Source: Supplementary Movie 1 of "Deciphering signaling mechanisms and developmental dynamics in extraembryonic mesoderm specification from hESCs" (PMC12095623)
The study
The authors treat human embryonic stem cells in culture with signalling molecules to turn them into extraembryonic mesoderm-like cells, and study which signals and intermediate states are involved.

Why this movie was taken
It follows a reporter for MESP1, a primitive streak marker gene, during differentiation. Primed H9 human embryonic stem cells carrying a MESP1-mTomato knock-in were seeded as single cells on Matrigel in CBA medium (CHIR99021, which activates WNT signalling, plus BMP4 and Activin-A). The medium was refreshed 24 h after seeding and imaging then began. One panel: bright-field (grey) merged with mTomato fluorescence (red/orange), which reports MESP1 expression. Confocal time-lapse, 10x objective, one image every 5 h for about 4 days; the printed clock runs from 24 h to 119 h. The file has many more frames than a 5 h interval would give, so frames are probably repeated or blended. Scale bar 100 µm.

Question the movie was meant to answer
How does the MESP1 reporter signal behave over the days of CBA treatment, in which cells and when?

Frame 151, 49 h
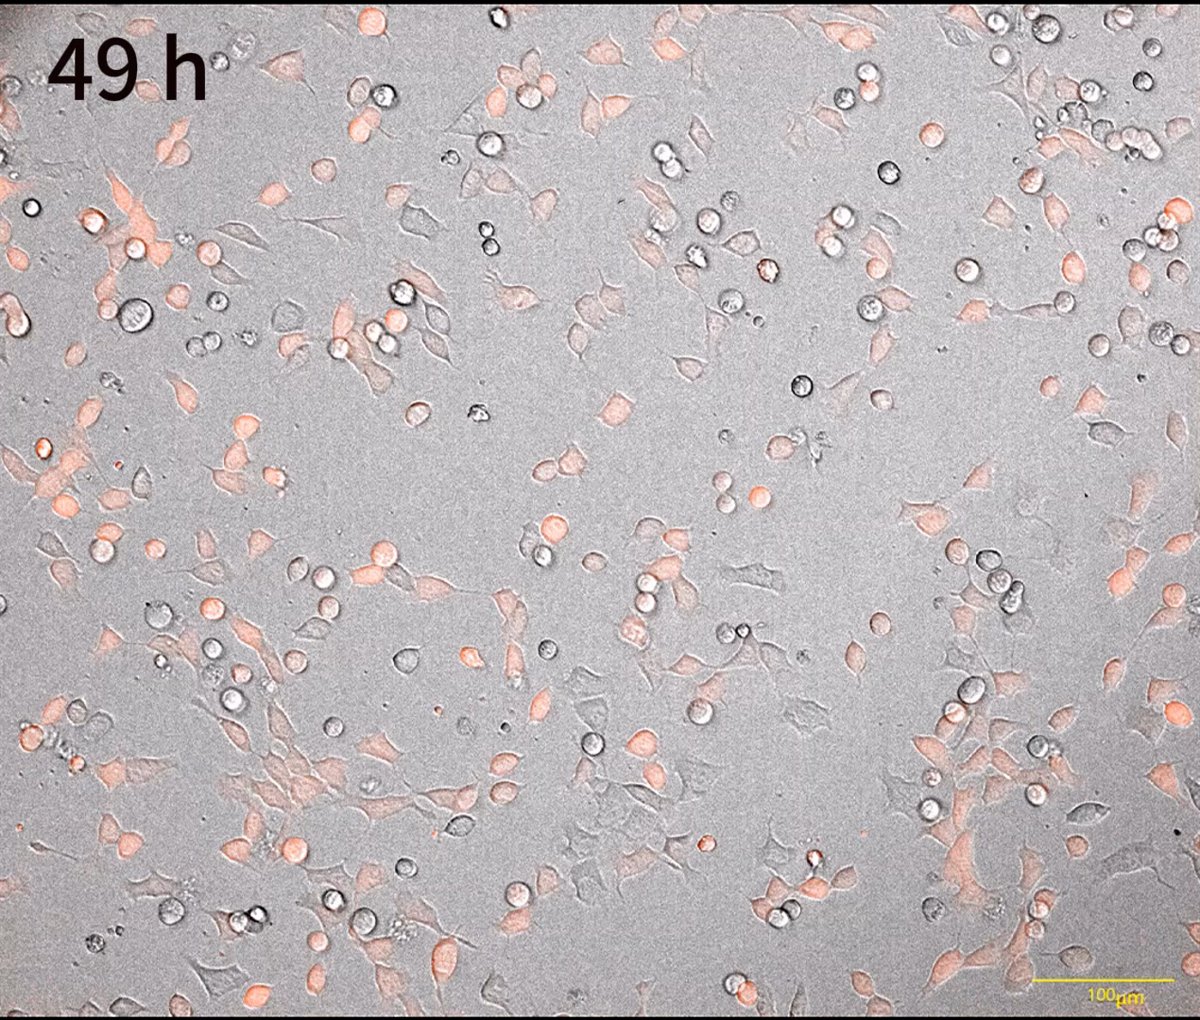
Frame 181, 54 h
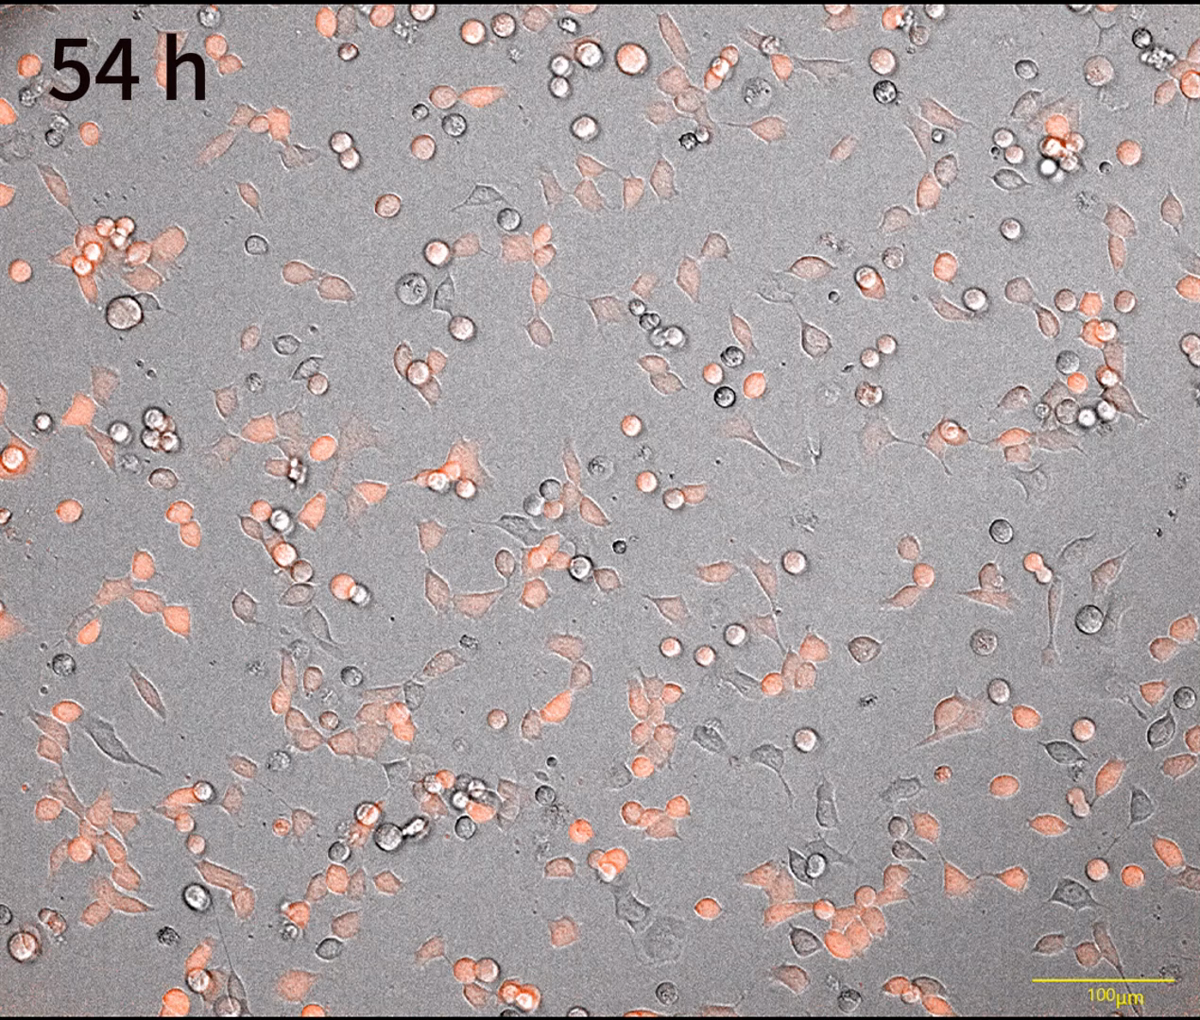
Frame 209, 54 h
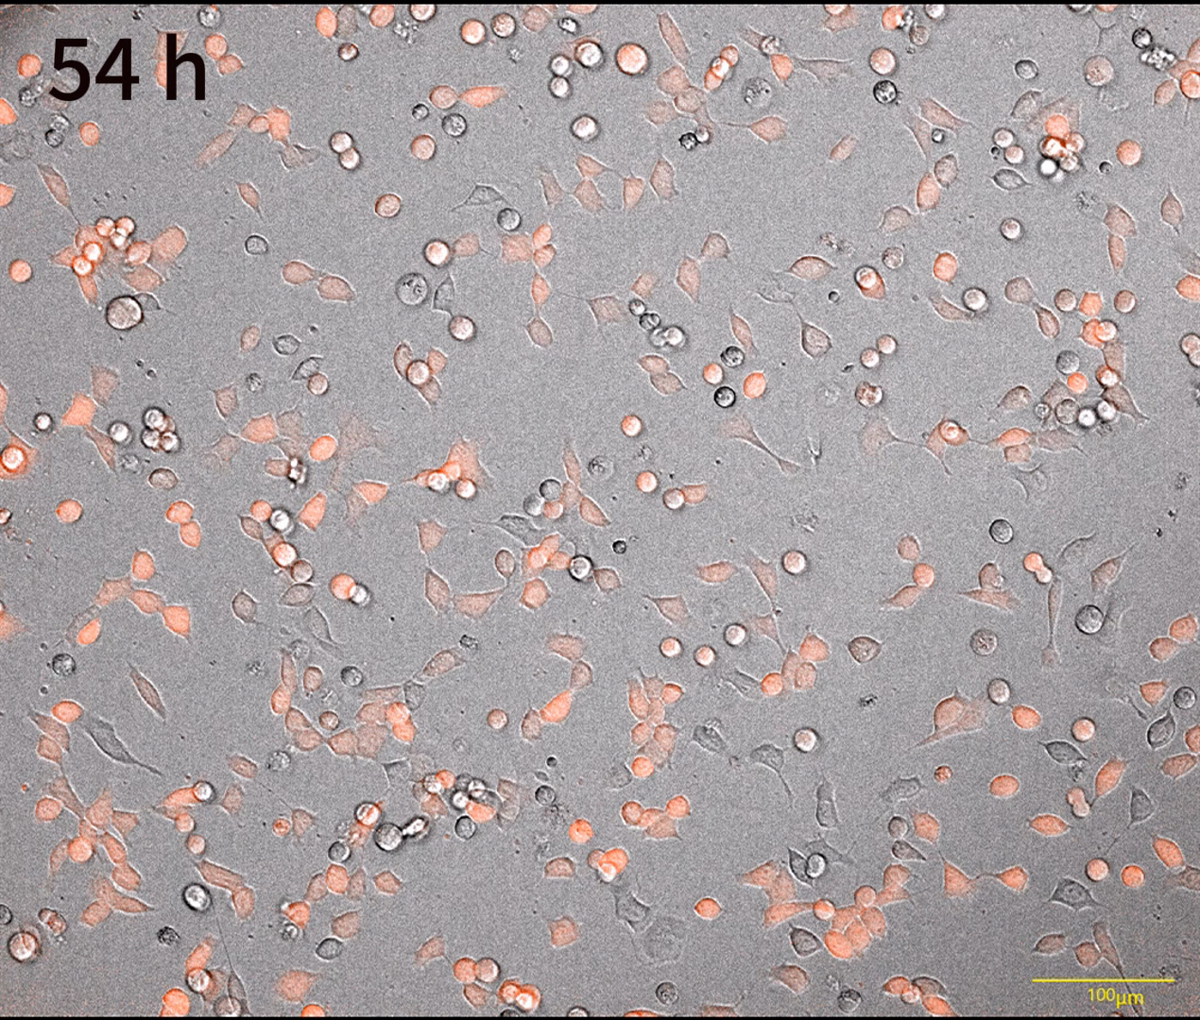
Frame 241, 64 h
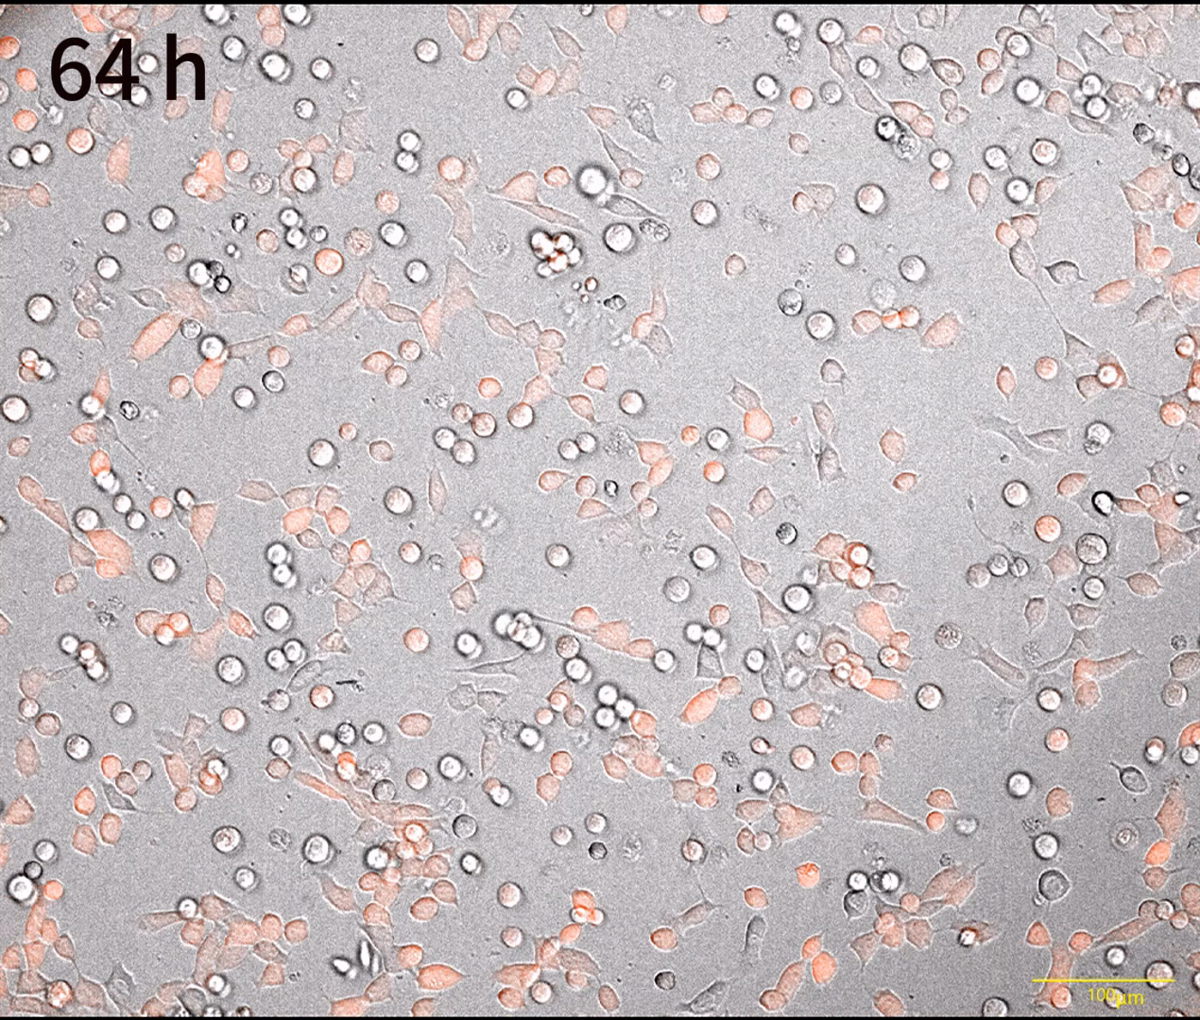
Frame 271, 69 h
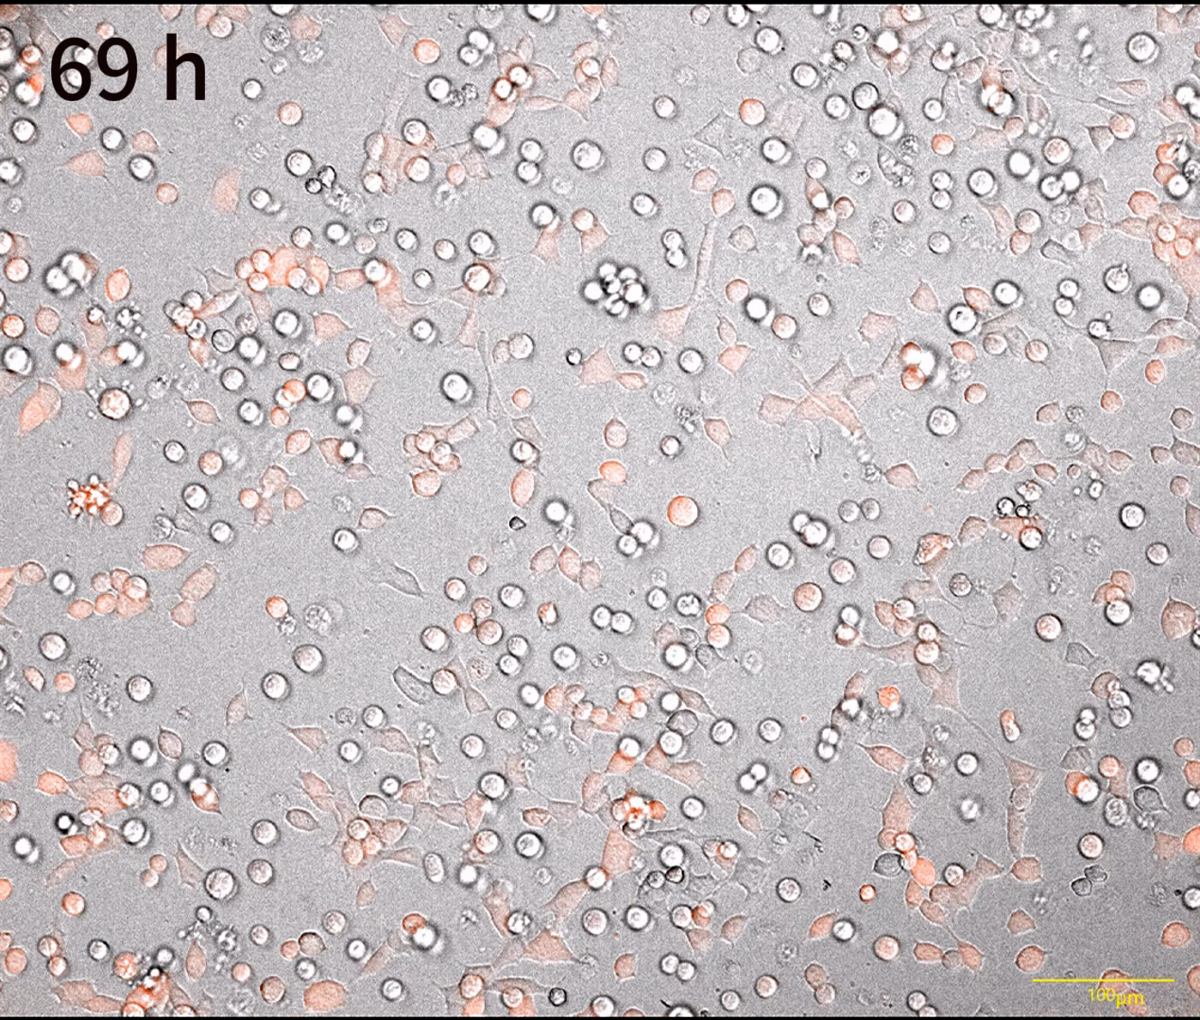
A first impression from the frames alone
A recurring class of mTomato-dark cells with a distinct lens, spindle or angular, sharply outlined form. From 49 to 99 h, cells without visible mTomato keep appearing beside labelled ones, and many share an appearance: a smooth, dark, well-defined edge and a lens or spindle shape, or a thin stellate body. Examples are the lens-shaped cells at 49 and 64 h, the large spindle at 74 h, the angular group at 84 h and the lens-shaped cells at 99 h. Labelled neighbours at 54 h are more often oval and compact. If dark cells were only late responders, they should become scarcer and look like the rest. A persistent look suggests (inference) a separate state: cells that bypassed MESP1, left it early, lost the reporter by silencing, or took another fate under BMP4 and WNT activation. Different cells may be seen at each time, so persistence of individuals is not shown.

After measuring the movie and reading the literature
Unlabelled cells are mixed, not one class
In one filmed field, some attached stem cells stay dark while their neighbours switch on an early-mesoderm reporter, but only 10 of 53 shape-scored dark cells had the described sharp lens or angular look, and half of the 20 cells with that look were labelled.

When primed human stem cells are pushed towards extraembryonic mesoderm, most pass through a MESP1-positive, streak-like step. Do the cells that stay dark form a recognisable class? The decisive tests cannot be run here: images are 5 h apart and do not register, so no cell can be followed, and nothing marks identity. Movie 2 is the same field, so there is no replicate.

The dark cells are real. Crisp lens-shaped and angular ones lie beside red neighbours and are black in Movie 2's separate fluorescence panel.

But they are not one class. I scored 472 attached cells at 49-69 h for outline in the nearly reporter-free blue channel, then read red. Of 64 dark cells, 47 were not sharply outlined; of 53 scored for shape, 10 had the described sharp lens or angular look, and 10 of the 20 cells with that look were red. Lens or angular shape did not predict darkness in the three images scored last (p=0.41), nor at 84-99 h (10/47 versus 3/17). Computed edge and rim strength, which follow my hand grade, did not separate dark from red (AUC 0.53, 0.51); rim darkness even tended the other way.

One result favours the first reader. Hand-scored sharp cells were more often dark, 17 of 50 against 47 of 422 (permutation p=0.001), and 9 of 16 against 22 of 155 in images scored last. It was absent in the reader's own 54 h region (5/19 versus 8/35) and rests on one scorer and one field.

Time gives a mixed answer. Lower-left dark cells thin from 7/57 at 54 h to 2/56 at 64 h, as late responders would; lower-right ones do not (13/54, 15/60, 11/57). By 84-99 h the whole labelled population dims and neither of two sharp cells is dark. The authors' count falls to about 10% positive by 99 h, so pooling 49 to 99 h probably mixes cells before, without and after MESP1 (inference).

The source paper plots the positive fraction, gives 94% by flow at 72 h, and shows a few residual OCT4+ or E-cadherin+ cells, mostly in patches, unlike the unclustered dark cells here. Earlier papers sorted and sequenced MESP1-negative cells from this kind of reporter. A MESP1-negative minority is therefore known.

Verdict: dark cells confirmed; a distinct morphological class not shown; a separate fate not supported. What is left is a weak, hand-scored bias of unknown cause.

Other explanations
1. A separate minority state (residual pluripotent, endoderm- or amnion-like), about 15%. For: enrichment of hand-scored sharp outlines, OR 3.1 overall and 7.8 in three images; the lower-right fraction stays at 19-25%. Against: 10/20 sharp lens/angular cells are labelled; no computed outline difference; the paper's OCT4+ or E-Cad+ cells on D4 lie mostly in patches, while dark cells here do not cluster (12 versus 10.4 expected); endoderm and amnion are 1.2% each on D5. Identity untested.
2. Optics: thin or out-of-focus cells look dim in a confocal section, about 10% as main cause. For: lens and angular cells are dimmer (median 78 and 81 versus 133 for oval). Against: fully dark cells sit at background. No thickness measure exists, so not excluded.
3. Merge colouring hides outlines of red cells: a small contributor to the visual impression. Contrast gain is 0.84-0.87 at high versus 0.87-0.93 at moderate fluorescence.
4. Reporter silencing or a non-knock-in subclone, about 5%. Lines of this kind reached 82.7% to over 90% and 97.93% positive elsewhere; no dark clusters. Genotype untested.

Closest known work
Nearest: PMC5259899 (opened). Same kind of H9 MESP1-mTomato line under BMP4+CHIR; day-3 MESP1- cells were sequenced and gave 1.5% CD31+ versus 18.5% from MESP1+ cells; MESP1+ cells lose adhesion genes relative to undifferentiated cells. Same: a MESP1- minority with different genes and fate bias. Differs: no Activin-A, no single-cell outline. 
PMC7295063 (opened in passages): H9 MESP1-T2A-membrane-tdTomato; mTomato- cells sorted, sequenced and separate by PCA, with MESP1 nearly undetectable. Cardiac protocol, no outline in the passages read. 
PMC12095623 (source, opened): fraction over time and minor fates. 
PMC13120680 (abstract only): cadherin switching in streak differentiation; a lead, not a test. 
Left as new: only a weak, hand-scored link between crisp outline and absent mTomato, not reproduced by computed measures.

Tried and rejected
Tracking by registration: no peak. Automatic bright-field segmentation: broke faint cells, merged floating ones, discarded. Movie 2 bright-field contrast: AUC 0.49, half resolution and neighbour-contaminated. Edge and rim measures: no separation, and rim darkness correlates weakly the other way (rho -0.145, p=0.002). Clustering: none. First three images: no effect (p=0.26). 54 h lower right: not blind, seen in colour; no sharp-outline enrichment there (5/19 versus 8/35). Late shape test at 84 and 99 h: no effect, only 2 sharp cells. One scorer throughout; cut-off of 20 grey levels is mine (10 and 30 gave the same direction in the three last images).

